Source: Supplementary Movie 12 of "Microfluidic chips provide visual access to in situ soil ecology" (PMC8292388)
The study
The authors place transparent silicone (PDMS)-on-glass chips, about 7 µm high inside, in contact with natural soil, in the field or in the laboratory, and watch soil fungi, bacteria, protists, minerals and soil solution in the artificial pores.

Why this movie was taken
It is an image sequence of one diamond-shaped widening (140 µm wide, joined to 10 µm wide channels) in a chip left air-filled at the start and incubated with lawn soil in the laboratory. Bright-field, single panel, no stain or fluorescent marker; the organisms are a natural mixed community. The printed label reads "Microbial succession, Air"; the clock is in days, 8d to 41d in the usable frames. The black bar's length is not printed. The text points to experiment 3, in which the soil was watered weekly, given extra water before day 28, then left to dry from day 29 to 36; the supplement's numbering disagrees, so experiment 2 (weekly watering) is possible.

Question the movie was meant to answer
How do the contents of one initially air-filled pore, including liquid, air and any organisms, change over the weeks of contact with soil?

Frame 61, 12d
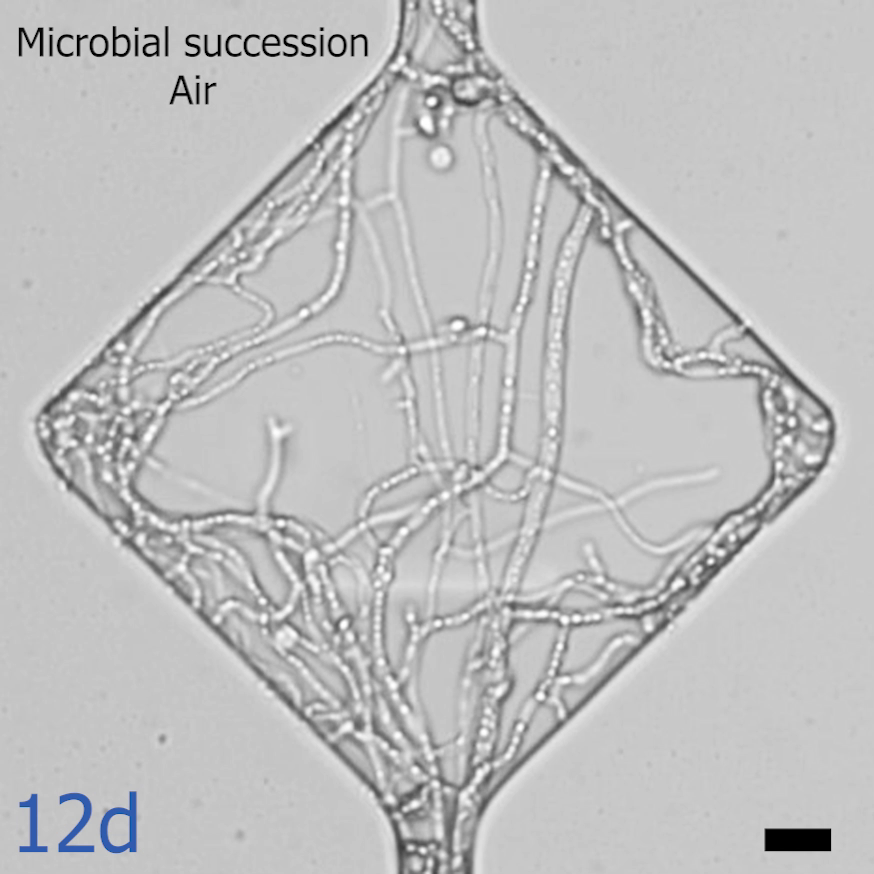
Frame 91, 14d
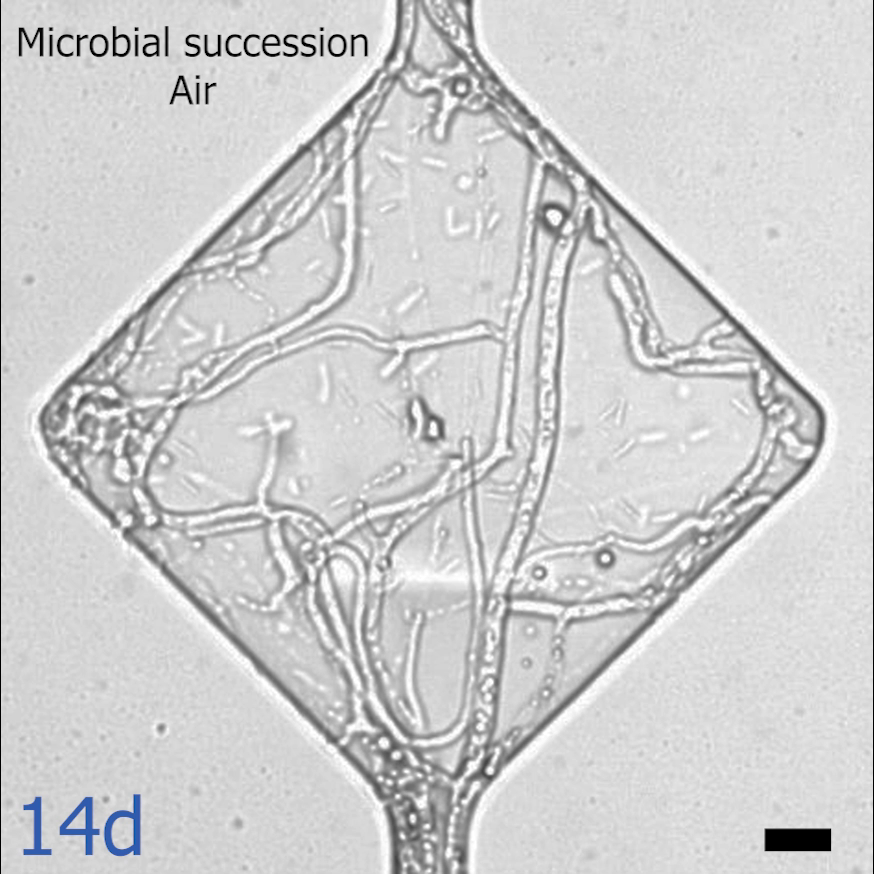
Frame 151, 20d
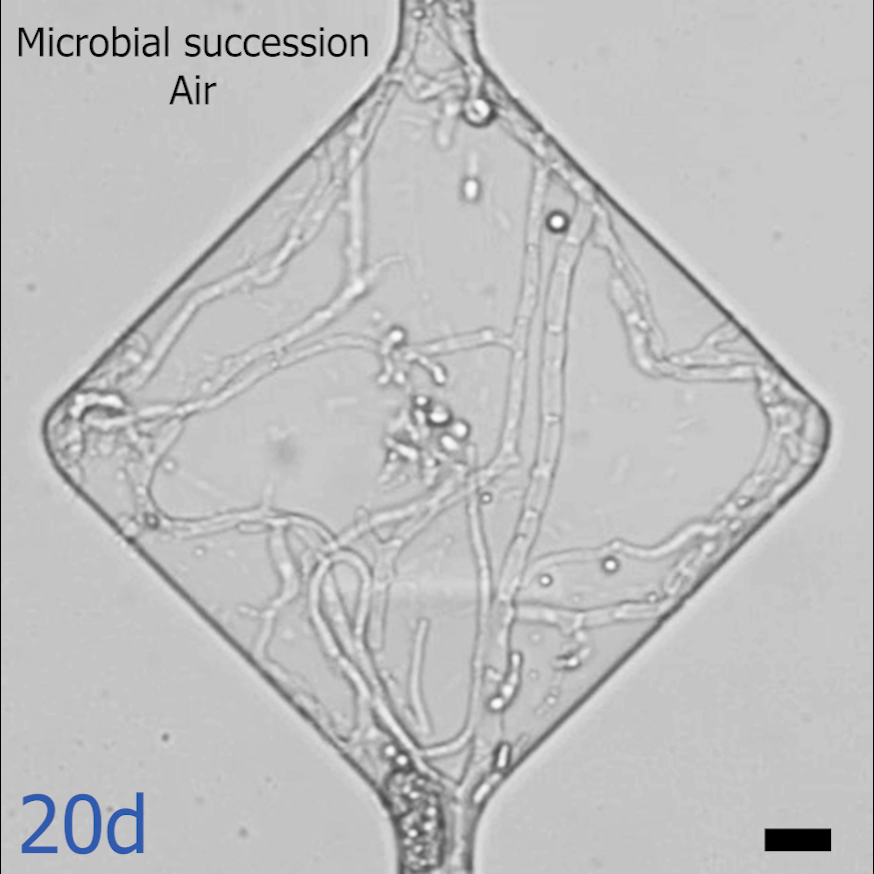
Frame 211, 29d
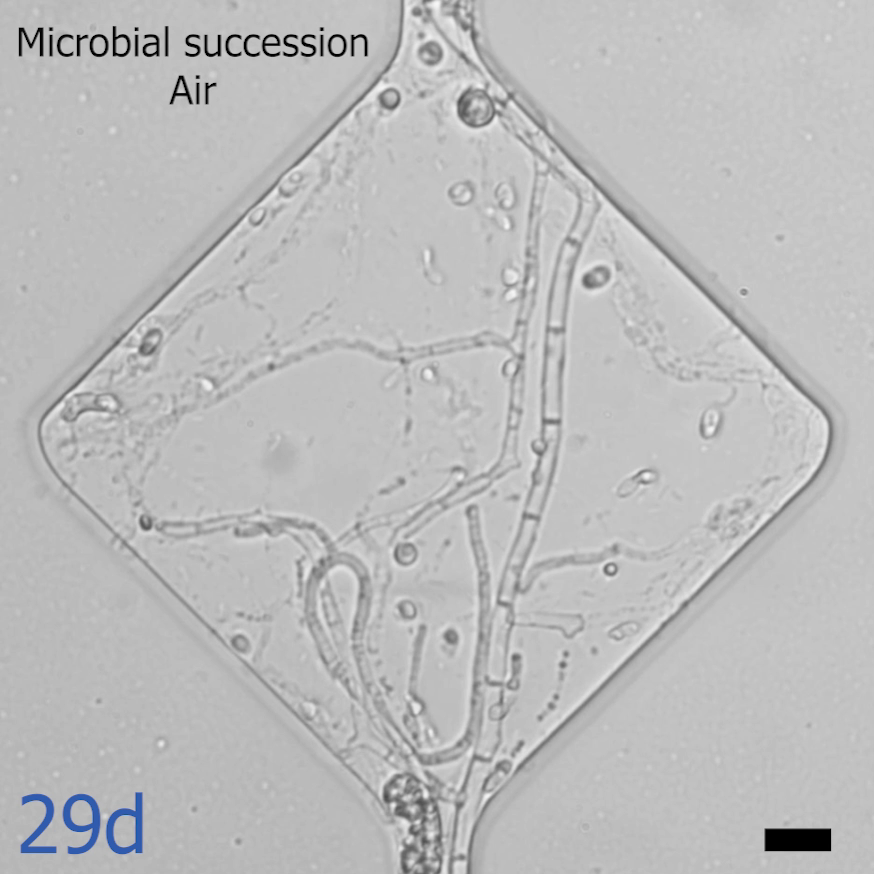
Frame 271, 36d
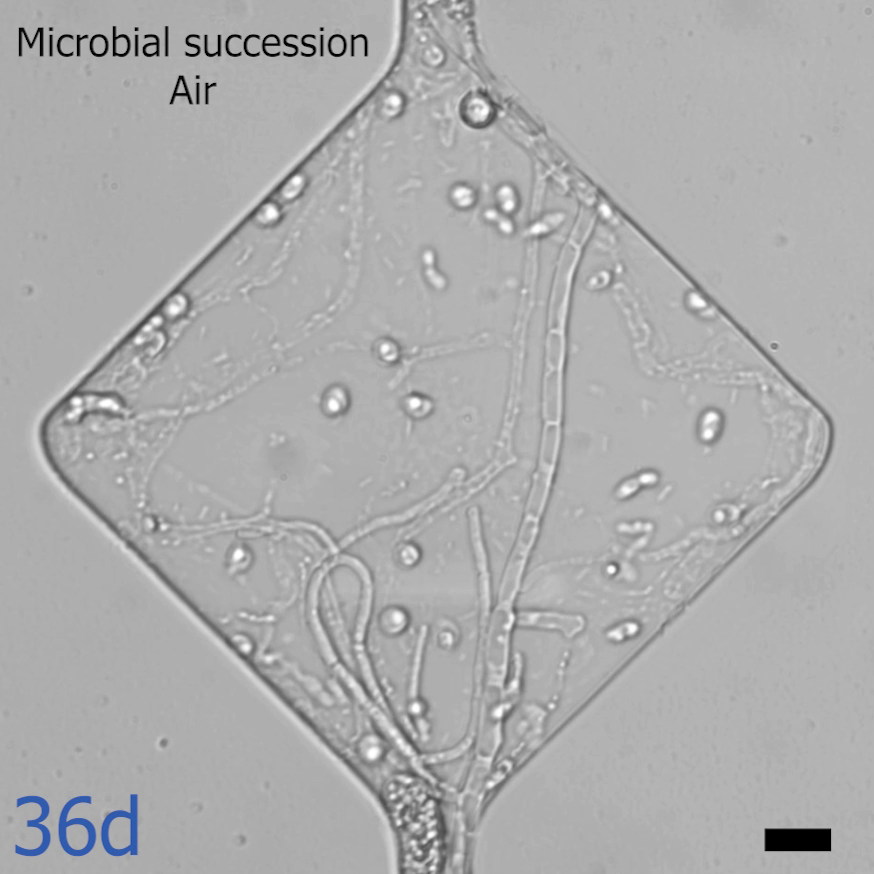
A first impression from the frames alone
A transient clump forms on the line of a lost hypha, opens into lobes, then disappears as rounded bodies spread. Frames: a pair of dark, angular bodies on day 14 becomes a larger refractile cluster by day 18. By day 20 it is a looser group of rounded and finger-like lobes, and by day 28 it is gone. It lies in line with a stub on the cross-hypha and near a blunt hyphal end, where fine hyphae ran on day 12. Separate rounded and oval bodies are common by day 28. Inference: the clump could be a short-lived spore-forming or yeast-like outgrowth, or a group of amoebae feeding at a leak, and so a local source of the later bodies. A mineral that formed on hyphae and later dissolved would fit the angular early look. Timing and place suggest a link, but no release was seen.

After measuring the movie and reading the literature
Short-lived cell-like clump beside a decaying fungal thread
In one soil-connected pore (1 of the 3 opened pores that held fungal threads), a knot of bright, cell-sized bodies stood beside a decaying fungal thread on days 14 and 18, was looser on day 20 and was gone by day 28; what the bodies were is untested, and nothing shows that they seeded the later ones.

What the clump was cannot be tested here: the stills carry no motion, stain or polarised light, and no body was followed across the unsampled days 20-28. What is seen is one clump in one pore.

It is real. The movie is 11 still images. Three of them, days 14, 18 and 20, show a high-contrast group of bodies in the pore centre. Dark pixels there rise from 59 on day 12 to 833, 1134 and 722, then fall to 8 on day 28. The clump lies on the line of a fine hypha that is clear on day 12, a ghost on day 14 and a row of dots on days 28-29. So the hypha decayed, leaving some residue.

The best guess, at about 50%, is a few protist cells gathered at the decaying hypha. Scattered bodies in the sister pore of Movie 13 can also look dark-rimmed, bright and faceted, and the authors arrow a protist there, though on day 36. The contrast match is partly built in, since the detector picks dark objects. Day-20 lobes have rim radii of 7-10 px, near the day-28 bodies (6-11), but day-36 bodies are larger (11-13). The clump changes shape between visits.

Several measurements weaken this. Loss without residue would argue against a fungal wall, but a control hypha also matched poorly on day 28 (0.23), and thin hyphae near the clump had faded by day 14. The stub-matching test failed, and the clump match from day 20 to 28 is no better than chance can explain, as the control also fell. On day 18 the clump joins the stub. A short fungal or yeast-like outgrowth therefore keeps 30%, and a dissolving mineral 12%.

The idea that the clump seeded the later rounded bodies is not supported. One body is already 44 µm away on day 20; only 1 of 13 listed day-28 bodies lies within 10 µm; and Movie 13 has similar bodies by days 12-14 without a clump. Waterlogging before day 28 offers another way in.

No other opened movie (0 of 5) shows the clump on a stub, and 1 of 3 opened hyphal pores has it. Looser clusters appear in the water and malt pores.

The paper prints this pore on the key days in Supplementary Fig. 4a without marking the clump. Supplementary Fig. 5 was not opened. Fungus-attacking amoebae are long known. What remains is one unidentified, unlabelled clump; hourly imaging from day 12 to 28 with polarised light and DNA and chitin stains would identify it.

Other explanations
Fungal or yeast-like outgrowth, or spore cluster (about 0.3). For: joined to the stub on day 18; finger-like lobes on day 20; fine hyphae can fade without a clear ghost. Against: nothing clump-like remains on days 28-29, though thicker hyphae do. Waterlogging before day 28 could have removed loose spores.
Mineral or crystal that formed and dissolved (about 0.12). For: very high contrast and angular look on days 14 and 18; day 18 reaches the pore's 99.9th percentile. Against: rounded lobes on day 20; similar look of free bodies in Movie 13. Polarised light or Raman needed; neither exists for this pore. The paper's Raman data identify quartz particles.
Bacterial microcolony or carried debris (about 0.08). Against: lobes are wider than the rods, and the clump stays on one hyphal line for three visits.
Clump as the source of the later rounded bodies (a separate question, about 0.1): not supported, not excluded. Against: one body is present on day 20 about 44 µm away; 13 hand-listed day-28 bodies lie 9-50 µm from the site, with 1 of 13 within 10 µm; others sit at the channel mouth; Movie 13 has similar bodies on days 12-14 without a clump. For: similar lobe and body size; many bodies appear only after the clump. No body was tracked across the 8-day gap.

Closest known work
Nearest opened: PMC8292388 (source). Same pore, printed; protists more frequent with hyphae. The clump is not described in what was read.
PMC10593611 (opened, passages): cites vampyrellid amoebae perforating and lysing hyphae, and Acanthamoeba eating yeasts but not Fusarium culmorum hyphae; Leptophrys vorax trophozoites and digestive cysts rise as mildew spores fall. Same: amoebae use fungi, then encyst. Different: culture and leaves, known species, spores as prey.
PMC5723301 (opened, passages): review of fungus-eating soil amoebae; no soil-pore imaging in the passages read.
Seen only in search results: PMC11604758 (protist communities on mycorrhizal hyphae), PMC11237637 (Protostelium aurantium), PMC12676721 (protist food web in a soil chip).
Left as new: only the description of one unlabelled, unidentified transient clump at one decaying hypha.

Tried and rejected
Counts of rods in three hypha-free windows (11-30 objects, no trend, day-14 noise about three to four times higher) could not follow bacteria, so no grazing claim is made. Matching the small stub to show it hidden on days 18-20 and back on days 28-29 failed (from day 14: 0.48, 0.34, 0.31, 0.41). Clump match from day 20 to 28 is not discriminating, because the control junction also fell to 0.29. Artefact reading (drift, focus, splicing) rejected: the clump is in three separate images among recognisable hyphae. Not run for lack of calls: hand-vetting of Movie 13 objects, a count of fading hyphae with and without clumps, opening Supplementary Fig. 5.

